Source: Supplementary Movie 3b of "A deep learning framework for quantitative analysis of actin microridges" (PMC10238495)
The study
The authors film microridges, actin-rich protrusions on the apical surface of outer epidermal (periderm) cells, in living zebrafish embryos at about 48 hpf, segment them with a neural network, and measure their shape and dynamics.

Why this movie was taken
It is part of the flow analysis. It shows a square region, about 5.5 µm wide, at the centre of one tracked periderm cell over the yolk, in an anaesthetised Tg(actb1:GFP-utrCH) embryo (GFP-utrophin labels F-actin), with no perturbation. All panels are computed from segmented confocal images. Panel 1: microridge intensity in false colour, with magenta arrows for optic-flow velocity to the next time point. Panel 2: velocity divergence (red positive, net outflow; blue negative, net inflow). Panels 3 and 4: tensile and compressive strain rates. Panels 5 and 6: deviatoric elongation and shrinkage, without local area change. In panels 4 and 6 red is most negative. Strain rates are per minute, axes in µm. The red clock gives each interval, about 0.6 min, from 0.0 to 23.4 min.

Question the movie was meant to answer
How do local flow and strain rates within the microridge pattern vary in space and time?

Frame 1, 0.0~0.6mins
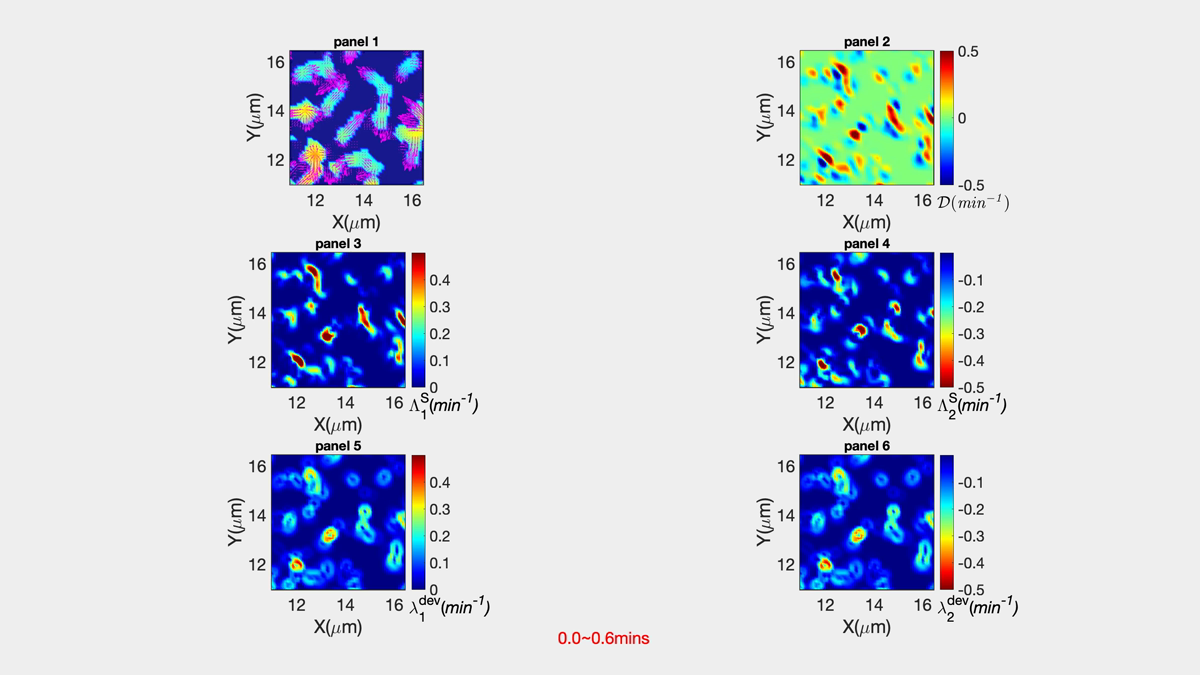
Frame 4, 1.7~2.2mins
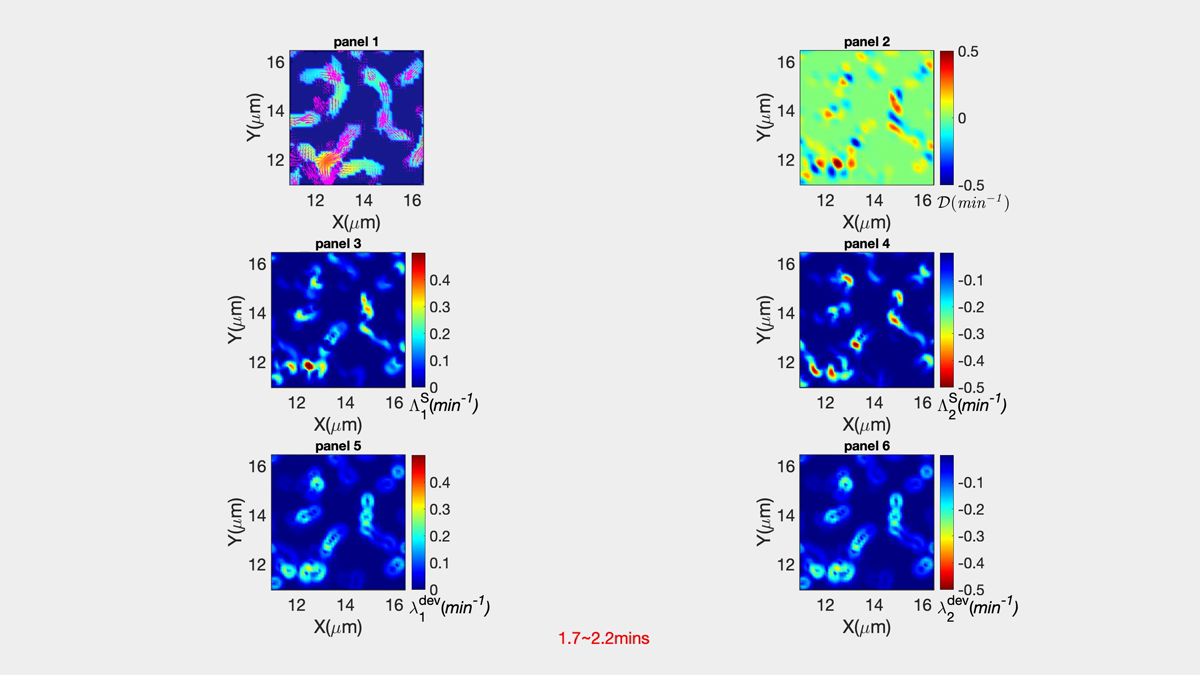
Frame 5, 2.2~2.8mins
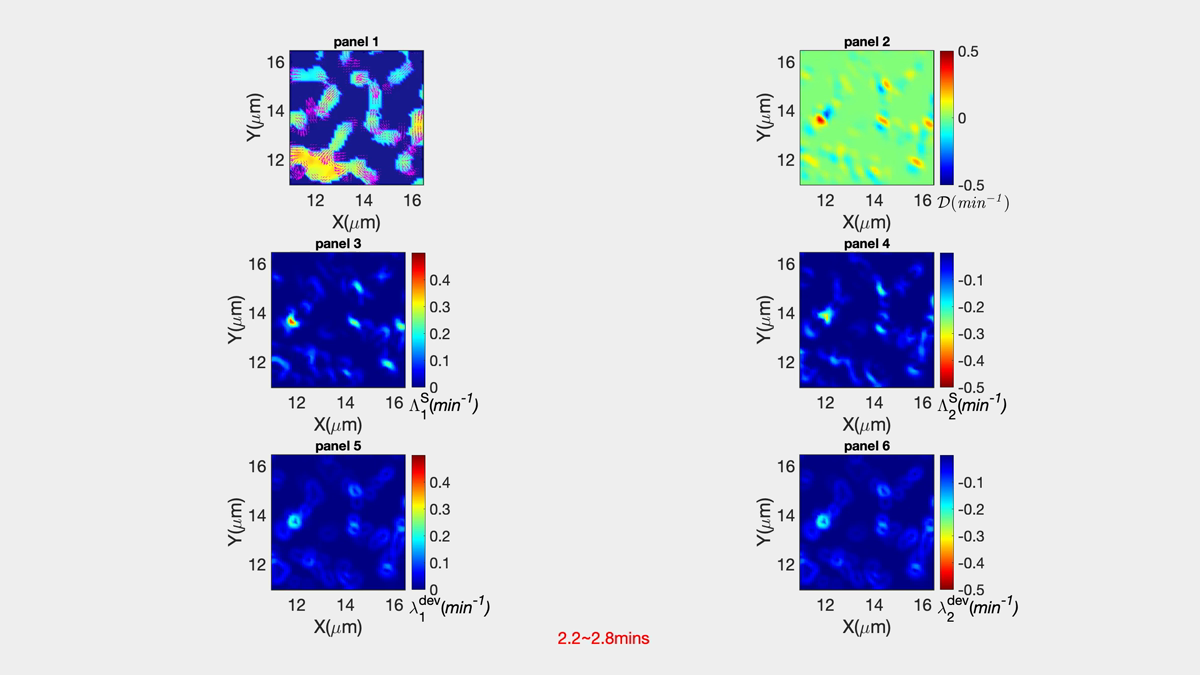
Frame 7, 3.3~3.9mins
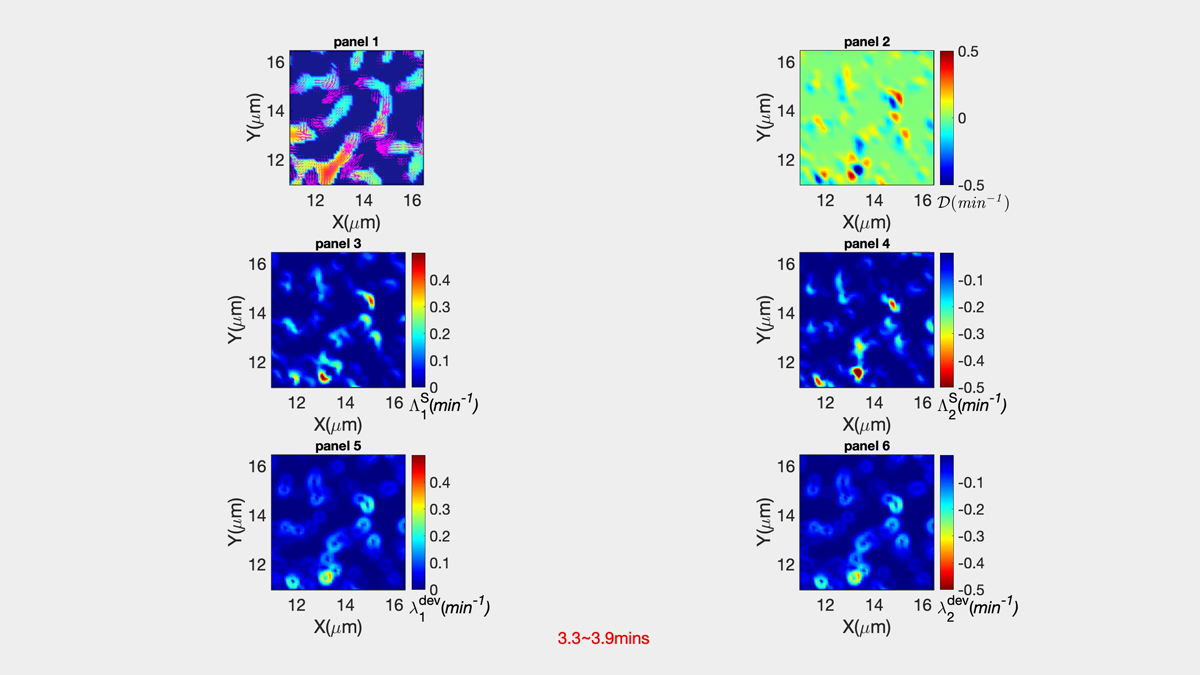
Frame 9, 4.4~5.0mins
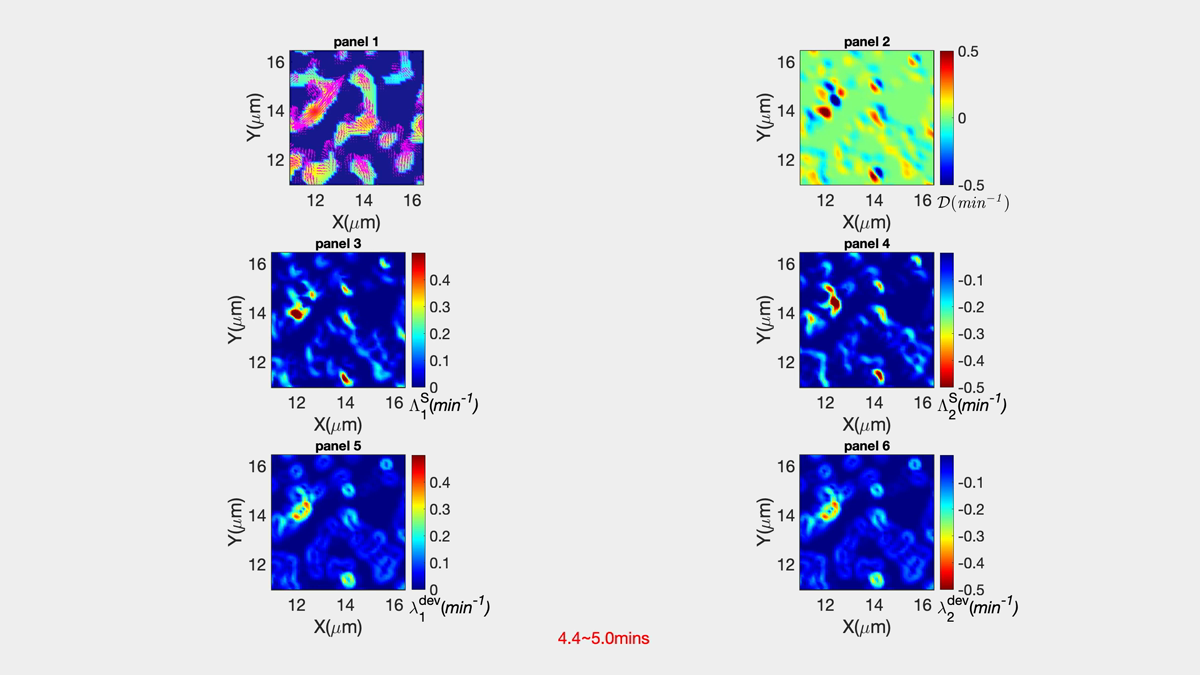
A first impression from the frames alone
Most strain sites look like small sliding patches of ridge, with tension and compression as the two ends of one displacement. Seen: outflow lies beside inflow at many sites, tension lies near compression, and panels 5 and 6 show rings or ovals with a dark centre around active spots. Reported deviatoric peaks are often about half the divergence and compression peaks (about 0.25 against 0.5). Established kinematics: a bump of velocity in one direction, v = v0 G(r), gives a divergence dipole, tension behind, compression ahead, and deviatoric magnitude |grad G|/2, which is a ring with zero at its centre and half the peak divergence. A pure actin sink or source would instead give one central divergence spot with an opposite surround. Inference: many sites report a ridge segment shifting, or an apparent shift, rather than actin gathering or a contractile focus. If flow is recovered mainly on ridges and falls toward zero in the dark gaps, even rigid drift would create such strain, contrary to note 4. True contraction would be the minority of sites with unpaired inflow.

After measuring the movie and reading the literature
Strain dipoles come from a flow calculation fault
The paired red and blue strain spots in this movie line up on the same image diagonal in all 42 intervals, as they would if the vertical velocity had been entered for both velocity components, so they are not evidence that ridge patches slide.

The flow code was not available, so the fault described here is inferred from its output, in two movies of one cell each.

The movie maps how actin intensity seems to flow and deform on a zebrafish skin cell. The first reader saw outflow beside inflow, tension beside compression and rings of deviatoric strain, and took these as small ridge segments sliding.

The pattern is there. After decoding the colours, 98% of 833 strong sites have an opposite partner nearby, and deviatoric magnitude is close to half the divergence. But 83% of pairs lie within 30 degrees of one image diagonal. That diagonal dominates in 42 of 42 yolk frames and in 20 of 20 frames of the flank cell in Movie 4b. Ridges curve in every direction, so sliding should not do this.

I recomputed flow from the intensity movies 3a and 4a. Correct divergence shows such dominance in 1 of 42 and 0 of 20 frames; entering one component twice gives it in all. Entering the vertical component twice matches panel 2 best in 41 of 41 and 19 of 19 intervals. In the yolk, regression finds only the two gradients of vertical velocity, in equal amounts; in the flank they dominate but are unequal. At wrong times the match vanishes. Assuming equal components, panel 2 predicts the rings of panels 5 and 6.

By eye, Fig. 5e agrees. It covers the same interval as movie frame 1: where arrows radiate, the figure has one outflow spot and the movie a diagonal pair. Panel 1's arrows do not favour the diagonal. The arrows and the figure thus appear sound, while panels 2-6 do not follow the stated equations.

Some measurements are weaker. Correlations are 0.50 and 0.35. The first interval alone does not decide. Direct comparison with the deviatoric panels favours the fault in 36 of 41 yolk and 14 of 19 flank frames, but the flank medians go slightly the other way. My faulty-formula maps have fewer pairs than the panels (75% and 57%).

The sliding reading is not supported by these panels. Its kinematics are correct: a field with equal components is everywhere locally one-directional, so it mimics translation and hides any round source or sink. Its side concern has merit: a rigid 0.1 µm shift gives about a fifth of the real extreme divergence in both cells (0.43 of 1.9, 0.48 of 2.9).

Ridge shifting and actin turnover were both already filmed (PMC4309568). Which dominates here is open; my pair counts cannot tell, nor can the printed population values be judged.

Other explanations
1. Small ridge patches really slide (first reader). For: a one-directional bump has the same local kinematics. Against: sliding would have to run along one image diagonal in 62 of 62 frames of two cells from different body regions; arrows and independent flow do not. In correct divergence from my flow, 35% (yolk) and 27% (flank) of pair axes lie near 45 degrees (33% by chance). Likelihood as cause of the dipoles: 3%. Some real sliding is not excluded.
2. Whole-field drift or rigid shift. For: in my flow code a rigid 0.1 µm shift gives 99th-percentile |divergence| of 0.43/min (yolk) and 0.48 (flank), a 0.3 µm shift 1.12 and 1.27, against 1.9 and 2.9 in the real sequences. So apparent strain from a rigid shift is a real weakness. But the predicted fall of velocity in the gaps was not clear in the yolk (off/on ridge 1.88/2.10 px), more so in the flank (1.64/2.13). Against: it does not give the v_y-only signature. Likelihood as main cause: 1%.
3. Swapped gradient axes (vx + uy). Against: loses to v_y twice in every interval, uy coefficient near zero. 2%.
4. Gradient of speed. Against: correlation about 0. Under 1%.
5. Actin gathering or contraction at most sites. Panels 2-6 cannot test it: with equal components a round source or sink cannot appear as one.

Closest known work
PMC10238495 (source; opened): same data, adjacent sources and sinks claimed; its Fig. 5e lacks the diagonal dipoles and the fault is not reported.
PMC4309568 (van microridge live imaging; opened, passages): by time-lapse of GFP-UtrCH, microridges are 'constantly shifting in position through bending, merging and breaking', and photoconversion shows actin turnover within minutes. So shifting and turnover of ridges are both already known; no flow or strain maps in the passages read.
PMC9000090 (actomyosin pulse model), PMC6704121, PMC7535935 (microridge structure, keratin): titles and abstract openings only, not opened.
What is left as new: only the identification of a calculation fault in two supplementary movies; no new biology. A search for a published correction found none, limited to open PubMed Central titles and abstracts.

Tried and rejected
Two-frame flow gave weaker correlations with the same ranking (about 0.21 for v_y twice against 0.12). In the lag scan all formulas fell to about 0.07 or less at lags of -1, +1, +2 frames. Speed gradient, v_x twice, swapped axes, sum and difference of components were rejected. The u = v integration leaves diagonal streaks and does no better than |D| alone; its weight is in the contrast with the other diagonal and the ring shapes. The arrow measurement recovers 45 degrees on synthetic strokes, but arrow pixels may include ridge-edge colour. The first reader's ratio test (deviatoric = half divergence) cannot separate sliding from the fault: both give it. Pair counting in my own maps does not separate them either. My earlier use of it as a hint of real sources is withdrawn to a low probability.

